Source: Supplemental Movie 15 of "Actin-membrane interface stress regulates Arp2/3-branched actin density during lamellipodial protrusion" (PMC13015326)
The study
The authors use cultured mouse fibroblasts with labelled Arp2/3 complex, which nucleates branched actin, to test how adhesion to the substrate, signalling and mechanical conditions affect branched actin at the cell edge and cell protrusion.

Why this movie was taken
It tests local activation of Rac, a GTPase upstream of Arp2/3, in a cell on glass coated with poly-L-lysine (which attaches cells by charge, not through integrins) in standard culture medium. The cell is an Arpc2 knockout (4HT-treated) expressing ARPC2-HaloTag (JF646 ligand; cyan, reports Arp2/3) and Tiam1-DH/PH-TagRFPt-SspBmicro (red, the Rac activator). A membrane-anchored iLid (Venus, not shown) recruits the activator under 405 nm light. The yellow dashed oval, drawn on the first frame only, marks the stimulated region; light is given between frames, starting between 00:24 and 00:30. Single merged confocal view, about 6 s per frame, clock in min:s, 00:00 to 08:24. Scale bar 10 µm.

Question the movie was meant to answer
What happens to the Rac activator, to Arp2/3 and to the cell edge in and near the stimulated region, compared with the rest of the cell and with before stimulation?

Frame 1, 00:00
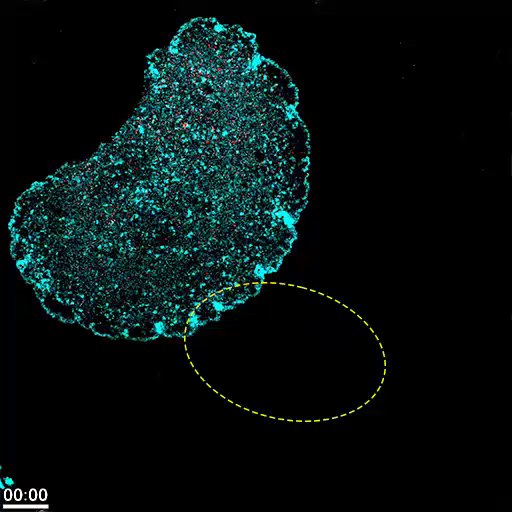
This fibroblast builds its protruding edge through a signalling chain: a Rac activator loads Rac with GTP, Rac-GTP switches on the WAVE complex, and WAVE activates Arp2/3, which nucleates the branched actin that pushes the membrane outward. ARPC2-HaloTag stands in for the deleted Arpc2, so its signal reports where Arp2/3 is. The Tiam1 DH/PH module should stay cytosolic until light opens iLid at the membrane and captures its SspB tag. In other fibroblasts, integrin adhesions support Rac signalling and help turn actin assembly into net advance. On poly-L-lysine, which holds the cell by charge, the experiment asks whether local Rac activation is enough to recruit Arp2/3 and drive protrusion.

Before light, the cell is well spread and already has Arp2/3 at its edge: a thin, discontinuous rim follows the scalloped convex margin, with dense clusters often where neighbouring scallops meet, perhaps small ruffles or folds. The concave side has little rim, so the cell has some existing asymmetry. Interior ARPC2 puncta may include endocytic or vesicle-associated actin. The Tiam1 module is sparse and scattered, with no enrichment at the edge. The target region covers a short stretch of already Arp2/3-positive margin and the bare substrate ahead of it, so any response must be judged against that baseline.

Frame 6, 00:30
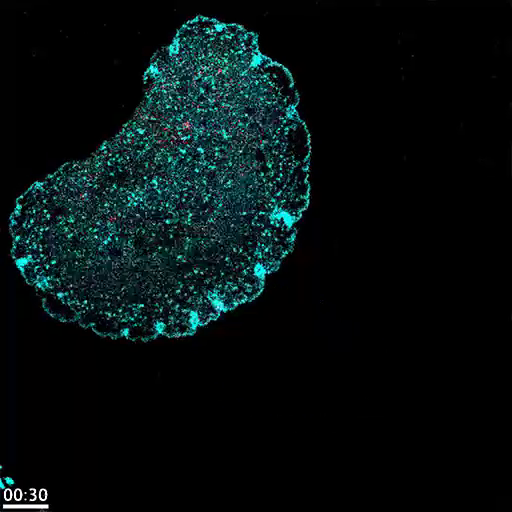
The cell is close to steady state in shape over these 30 s: Arp2/3 stays at the margin while the edge goes almost nowhere. The scallops keep their outline, both in the target stretch and elsewhere, and the dense ARPC2 clusters stay at the same notches. In other fibroblasts, Arp2/3 in lamellipodial networks turns over within tens of seconds to a couple of minutes, so this rim is probably being renewed, with any actin assembly offset by retrograde flow or membrane tension rather than converted into advance. The clusters' persistence makes briefly passing ruffles less likely than stable folds or anchored actin foci.

ARPC2 nevertheless begins to rise across the target stretch. It is about 10–20% above its first frames at 00:24 and about a third above at 00:30, in four adjoining parts of the margin together. Light is stated to start only after 00:24, so the first part of this rise may be spontaneous, or stimulation began slightly early; one distant unlit stretch rises as much in the same frames. The Tiam1 module remains sparse, with no clear accumulation at the targeted edge. Capture by iLid usually takes seconds, so recruitment may still be below detection. The edge baseline is stable, but the ARPC2 baseline is short and already drifting upward.

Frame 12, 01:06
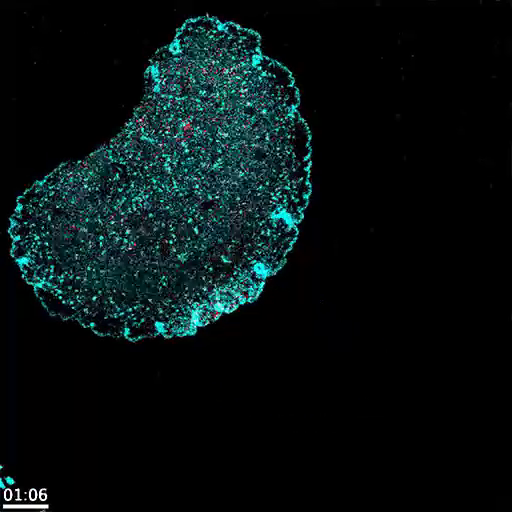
The cell has answered local Rac activation with Arp2/3 recruitment, but not yet with advance. The rise in ARPC2 that was just beginning at 00:24–00:30 continues without a break, reaching about 1.4 to 2 times its starting level along the targeted stretch by 01:06 and filling a band a few micrometres deep between the old dense clusters. Most scallops elsewhere keep only their thin rims, so the band is confined to the stimulated margin and its immediate surroundings, though single unlit stretches also fluctuate.

Sparse Tiam1 module appears within this band, clearest at 01:06. ARPC2 seems to rise first, but that need not reverse the causal order: a few captured activators can each load many Rac molecules, and their weak signal is easily hidden beneath bright ARPC2.

Because Arp2/3 fills a zone rather than only thickening the rim, Rac is probably being activated across the lit membrane, where WAVE can nucleate branched actin behind the edge too. The outline barely moves, so any new actin is probably absorbed by retrograde flow, membrane tension or upward ruffling; without integrin adhesions, little may convert into advance.

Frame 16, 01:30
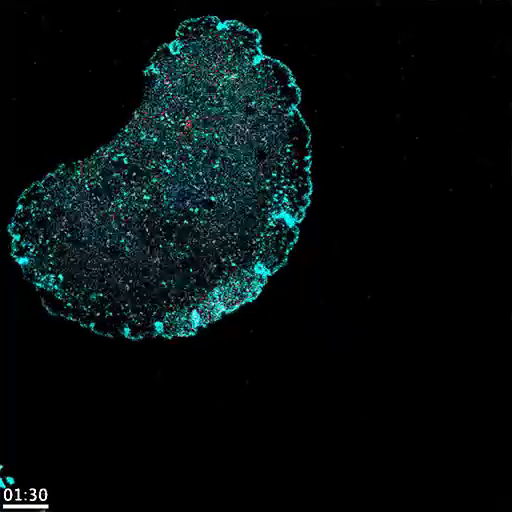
The cell is now holding a Rac-driven zone of Arp2/3 with little further growth. From 01:06 to 01:30 the ARPC2 band keeps about the same length and changes little in depth, and the scallops between the old dense clusters fill in. One of the two dense clusters inside the band, the one nearer its middle, is no longer distinct by 01:30, because its surroundings have risen to match it; the other still stands out. Sparse Tiam1 module stays mixed through the band and begins to exceed its level in unlit rims, as expected if captured activator keeps Rac loaded while Arp2/3 turns over. The band ends fairly abruptly near flanking clusters, so GTPase-activating proteins probably limit how far active Rac spreads.

The lit margin also smooths: its small scallops flatten into a straighter contour, with no clear net advance. Branched actin may now be pushing along the whole stretch, filling the shallow recesses, while tension or slipping of the network offsets further extension. Unlit scallops and their thin rims persist. Interior ARPC2 looks weaker at 01:30, but both signals drop together there across the cell in a single frame step, lit and unlit regions alike, so this is probably a display change and not evidence that the band is depleting Arp2/3 from the rest of the cell.

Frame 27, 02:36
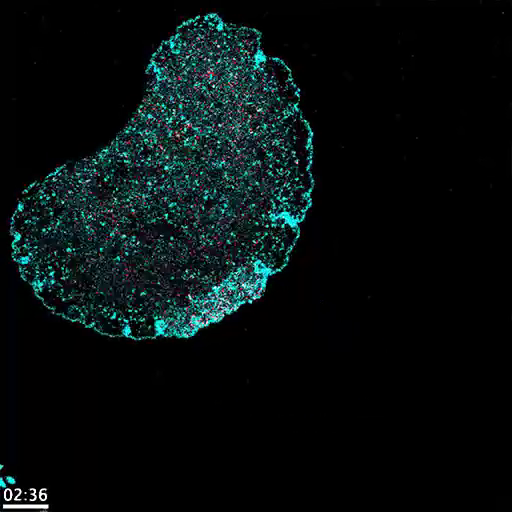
The lit stretch is still under Rac drive, and its actin is now being reorganised rather than extended. The Tiam1 module becomes much easier to see in the band, mainly from about 02:12 to 02:36, consistent with iLid capturing more activator as light pulses repeat. Some increase appears throughout the cell too, but it is densest here. ARPC2 stays high without comparable further growth, so Arp2/3 recruitment may be near a ceiling set by WAVE or by turnover.

The dense ARPC2 cluster within the band shrinks around 02:24 and is lost as a separate focus by 02:36, while the flanking clusters persist. Widespread nucleation has probably dissolved or remodelled that focus, letting its notch fill by a micrometre or less. Otherwise the lit margin barely advances, so a stronger activator signal is still not yielding sustained protrusion. Some distant clusters, notably on the upper lobe, also weaken; competition for Arp2/3 is possible, but ordinary remodelling could explain it.

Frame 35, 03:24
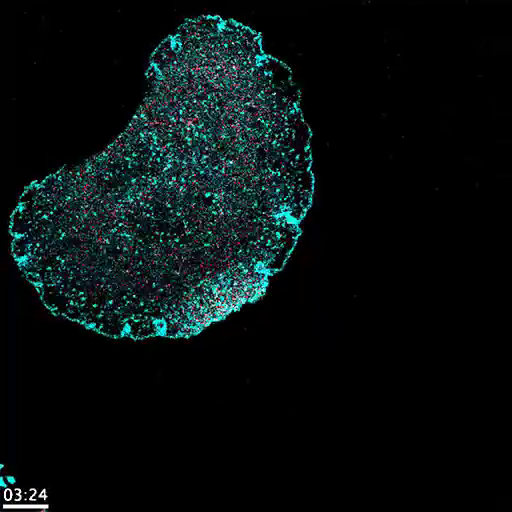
The cell still turns strong Rac drive into branched actin without advancing, and its Arp2/3 zone is losing its sharp rear border. The Tiam1 module keeps accumulating in the lit band, from about 1.2 to about 1.6 times its level in unlit rims, with no matching rise in ARPC2. Around 02:36 to 02:54, ARPC2 forms a fairly well-defined band. From about 03:06 its inner side grades into the cytoplasm, reaching perhaps a micrometre or two deeper, while ARPC2 and the Tiam1 module stay densest toward the lit margin. Retrograde flow may be carrying Arp2/3-bearing network inward, or active Rac and light-activated iLid may be diffusing along the membrane; the frames do not separate these.

The spread is inward rather than sideways: the flanking clusters still bound the response, and ARPC2 beside the cluster on the lower margin thins slightly. The lit contour hardly moves despite about three minutes of stimulation. The neighbouring unlit scallop beyond the other flanking cluster becomes straighter and may retract slightly, possibly from local tension or from Arp2/3 competition, though spontaneous remodelling is equally plausible.

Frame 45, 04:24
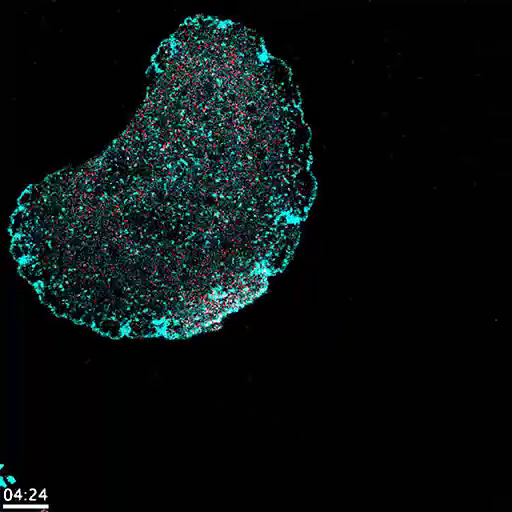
The lit cell still holds active Rac machinery, and its edge begins a local step forward at the end of this interval. The total ARPC2 in the band stays about level relative to the interior, but its arrangement changes: from about 03:54 a dense patch stands out at the rear of the band, and by 04:24 ARPC2 is concentrated in that patch and along the margin, with Tiam1 module prominent between them. Branched actin may be condensing into ruffles or folds, or flowing rearward and clumping; a single confocal plane cannot separate these.

Protrusion remains local: a small Tiam1-rich bulge appears on the lit edge at 04:18 and is still there at 04:24, carrying a few micrometres of margin 1 to 1.5 µm outward. Up to 04:12 the lit edge had gained only about 1 µm since the start, no more than unlit parts of the convex margin.

The neighbouring unlit scallop, straight and hollow-looking through 04:12, is rounded and contains more ARPC2 by 04:24. Its recovery during continuing stimulation weakens the earlier idea that sustained tension or Arp2/3 competition had straightened it, and favours spontaneous remodelling, although some spread of active Rac past the flanking cluster is possible.

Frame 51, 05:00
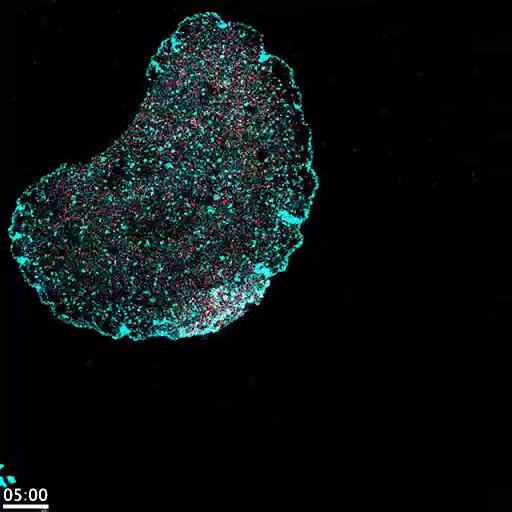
The lit edge now makes its clearest advance so far under continued Rac drive. The small bulge does not collapse: ARPC2 fills it by 04:30, so it stands as a corner, and between 04:42 and 05:00 the margin beside it moves out by 1 to 2 µm, absorbing it into a fuller, finely scalloped contour. Unlit parts of the convex margin move only a few tenths of a micrometre in the same time, so this step is local. Branched actin is probably pushing in short bursts, one part of the margin after another, that outpace rearward slip or membrane tension.

ARPC2 stays gathered in a dense rear patch and along the margin until about 04:42, but by 05:00 it is spread more evenly through the band again, intermixed with dense Tiam1 module. The total in the band hardly changes, so the patchiness was probably a phase of network rearrangement or ruffling, not breakup.

The dense ARPC2 cluster flanking the band on the lower margin shrinks from about 04:42 and is only a weak remnant by 05:00, much as the clusters inside the band were lost earlier. Active Rac may now be spreading past this border and remodelling the fold or focus, though spontaneous disassembly is possible. The opposite flanking cluster persists.

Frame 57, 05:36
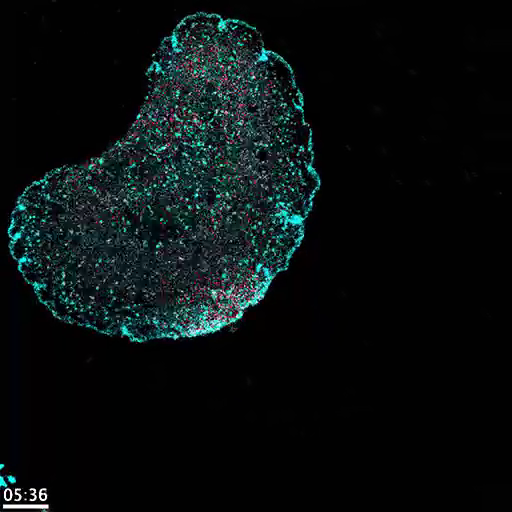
The cell sends out a brief bulge from the lit margin and withdraws it, but keeps the ground gained by 05:00. A bulge roughly 1–2 µm long, rich in Tiam1 module but poor in ARPC2, grows from about 05:06, is clearest at 05:18 to 05:24, and is largely gone by 05:36, leaving faint specks outside the edge. Membrane carrying captured activator apparently moved out ahead of the Arp2/3 network. A bleb or a thin fold would fit, and weak anchorage without integrins may let it collapse. The main lit margin behind it stays about 2 to 3 µm or more ahead of its starting position, so the step at 04:18–05:00 is stable protrusion on this scale, and only the bulge is transient.

As the bulge withdraws, ARPC2 becomes concentrated in a smooth strip at the margin, while Tiam1 module remains dense several micrometres deeper. The whole cell dims in both signals at 05:36; relative to the interior, the first few micrometres of the band lose little ARPC2, so the change is mainly a gain at the rim. Activator presence alone thus does not set where Arp2/3 is densest; WAVE availability, membrane tension or network turnover probably contribute. The flanking cluster toward the unlit scallop shrinks and elongates, and that scallop straightens again, as it did before recovering at 04:24.

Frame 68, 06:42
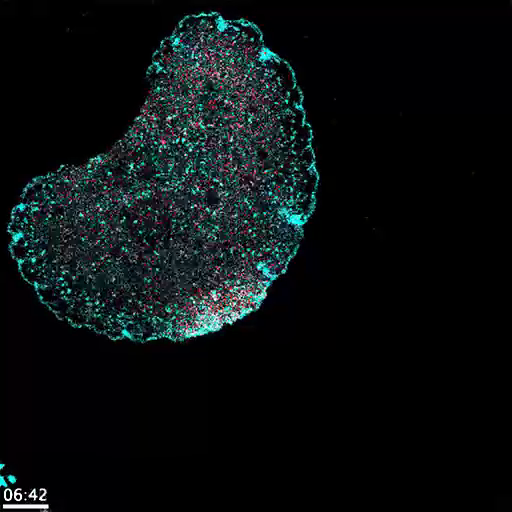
The cell holds both its Arp2/3 zone and its advanced edge after the bulge collapses. Relative to the interior, ARPC2 in the band stays nearly level through this interval. It is most concentrated toward the margin around 05:54, then broadens slightly inward, and by 06:42 it overlaps densely with the Tiam1 module in the outer part of the band; deeper in, the activator remains more prominent than Arp2/3. A steady amount of Arp2/3 with a shifting distribution suggests network that is continually renewed and moved, not a zone lost and rebuilt. The lit edge stays within about a micrometre of its 05:36 position, suggesting that rearward slip, tension or upward growth absorbs the new actin once the earlier step is over.

The response remains confined. The flanking cluster toward the unlit scallop now stands apart from the band. That scallop rounds again and fills diffusely with ARPC2 by 06:30, repeating its earlier cycle, which further favours spontaneous remodelling. On the lower margin the cluster that faded by 05:00 does not come back; the focus now distinct beyond the band is the next one along, present since the start.

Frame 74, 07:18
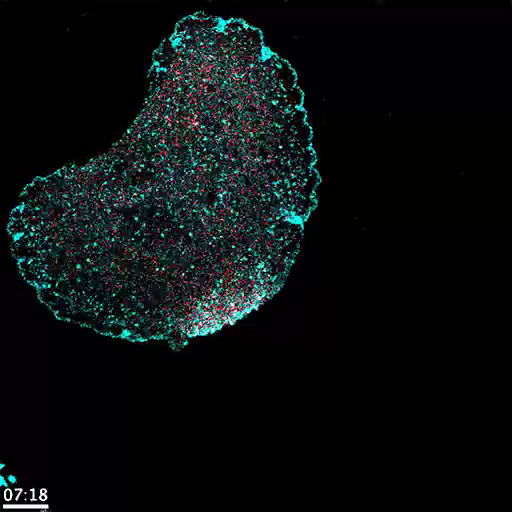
The cell now gains ground at one end of the lit band, where a fold or focus gives way. The ARPC2 cluster flanking the unlit scallop spreads along the margin from about 06:54 and is lost as a focus by 07:18. Its notch fills mostly between 07:00 and 07:06, moving the edge out about 2 µm locally and joining band and neighbouring scallop in one smooth arc. ARPC2 and Tiam1 module now reach into this stretch, so that flank no longer bounds the response. Active Rac probably spread and remodelled the focus, as may have happened inside the band, though spontaneous release of an anchored fold could also open the notch.

At the opposite end, a bulge appears by 06:54 and grows to about 2–3 µm. It is much poorer in ARPC2 than the adjoining band, so pressure-driven blebbing where membrane is weakly held fits better than Arp2/3-driven extension; a thin fold remains possible. Between these ends, the main lit edge scarcely advances.

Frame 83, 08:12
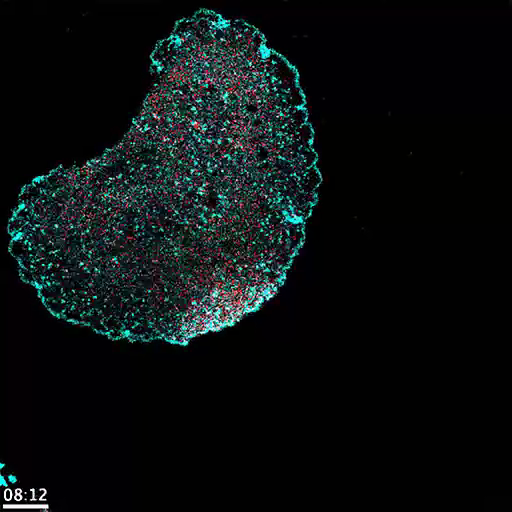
The cell pulls back its bulge and re-covers that corner with Arp2/3. The protrusion at the lower end of the lit band, ARPC2-poor at 07:18, persists at 07:24 and shrinks between 07:30 and 07:36 by about 1 µm, then settles. A continuous ARPC2 rim lines the flattened corner from about 07:36 and is dense by 08:12, leaving about 1 µm of gain over its position before the bulge. Delayed actin assembly beneath the membrane, followed by retraction over a minute or so, is typical of blebs in other cells (PMC4632591), so this supports the bleb reading.

The Tiam1 module spreads about a micrometre deeper and is prominent in the inner band from about 07:48, while ARPC2 stays densest toward the margin. This separation of activator and Arp2/3 has persisted since about 05:36, perhaps because WAVE is limiting away from the edge. The main lit edge still does not advance, but it holds its earlier gain.

Beside the band, the former scallop keeps the ground it gained and acquires a continuous thin ARPC2 rim rather than filling densely. A shallow corner returns at the junction but not the lost cluster, so the response has only weakly spread. Distant unlit scallops also remodel, so small contour changes alone are not evidence of Rac drive.

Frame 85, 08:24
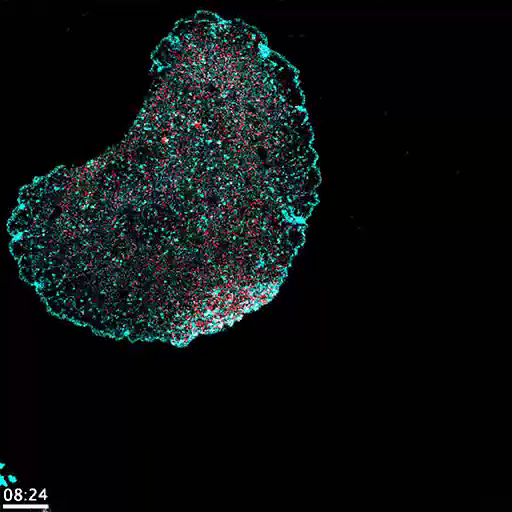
The cell ends the movie with Rac drive still on: the Tiam1 module is about twice as dense in the lit band as in unlit rims and fills its inner part, while ARPC2 is highest in a strip along the margin and grades off behind it. Over the last 12 s ARPC2 in the band does not change measurably, so this is a continuation of the separation seen since 05:36. WAVE near the edge or faster network turnover behind it may decide where Arp2/3 stays bound.

At the lower corner, where the bleb-like bulge was withdrawn, the ARPC2-lined edge rounds into a small lobe by 08:24, extending about 0.5 µm. Unlike the earlier bulge it contains ARPC2, so branched actin could be pushing or bracing it.

Over eight minutes of repeated light, Rac activation recruited Arp2/3 strongly and locally. The main lit margin ends about 2.5 to 3.5 µm ahead of its start, mostly from one retained step at 04:18–05:12, against about 2 µm for unlit convex margin; only the bulges were reversible. Protrusion specific to the lit stretch is therefore modest. Weak anchorage without integrins is a plausible reason, but this movie has no integrin-attached cell for comparison.

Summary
Light-triggered iLid captures the Tiam1 DH/PH module at the membrane. There it should load Rac, which acts through WAVE to activate Arp2/3. At the start, this poly-L-lysine-attached fibroblast kept thin ARPC2 rims and dense marginal foci, with an almost stationary edge. ARPC2 began to rise in the lit stretch at 00:24–00:30, around the stated start of light, and formed a band several micrometres deep by 01:06–01:30. It then stayed at roughly 2.5 to 3 times the interior level to the end, while its distribution shifted. The Tiam1 module became obvious later, from about 02:12, and kept climbing to about twice its level in unlit rims.

The lit margin gained only about 1 µm by 04:12, no more than unlit convex margin. It then stepped out 1–2 µm or more between 04:18 and 05:12 and kept most of that, ending about 2.5–3.5 µm ahead. A notch at one end opened around 07:00. ARPC2-poor bulges extended and withdrew around 05:06–05:36 and 06:54–07:36. Unlit convex margin gained about 1.5–2.5 µm and the concave side retracted about 1–1.8 µm, so the whole cell was also shifting slowly.

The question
Recruitment is clear: Tiam1 module and Arp2/3 both become enriched in the lit stretch compared with 00:00 and with unlit margins, which keep mainly thin rims and foci (01:30, 06:42, 08:24). Tiam1 signal also rises modestly across the cell, but remains densest in the lit band. The edge response is small: the lit margin smooths and advances about 1 µm more than unlit convex edges, mostly in one step, without a broad, rapid lamellipodium. In the paper's companion movie of this same cell in methylcellulose medium, light on the same coating drives a broad lobe out by more than 10 µm in about three minutes, so lack of an integrin ligand alone does not prevent protrusion. In other cells, raised viscosity promotes motility through an Arp2/3-dependent response (PMC9646524). Companion cells also differ: one on poly-L-lysine recruits Tiam1 with little ARPC2 rise or advance, and one on fibronectin gains ARPC2 and protrudes. One cell per condition, a short baseline with ARPC2 already rising, and no activator-dead control leave the cause of the weak advance open.

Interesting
1. Activator and Arp2/3 separate from about 05:36 to the end: Tiam1 module is denser 3–6 µm inside than at the rim, while ARPC2 is highest at the margin. WAVE or network turnover may limit Arp2/3 away from the edge. Confidence in the separation is moderate, in its cause low. Image a Rac-GTP sensor and WAVE with ARPC2.

2. ARPC2 foci disappear in and beside the lit stretch (01:30, 02:36, 05:00, 07:18), and notches fill. Rac may remodel anchored folds or actin foci. Confidence is low to moderate, because some distant foci also weaken, though the next focus along the lower margin persists. Compare focus lifetimes with an activator-dead Tiam1, and image membrane and F-actin in three dimensions.

3. The lower corner bulges with little ARPC2 (07:18), then shrinks and gains an ARPC2 rim (07:36–08:12). This suggests a pressure-driven bleb where membrane is weakly held. Confidence is moderate; a thin fold remains possible. Image membrane, cortex and ezrin, and test whether myosin inhibition or raised osmolarity prevents it.

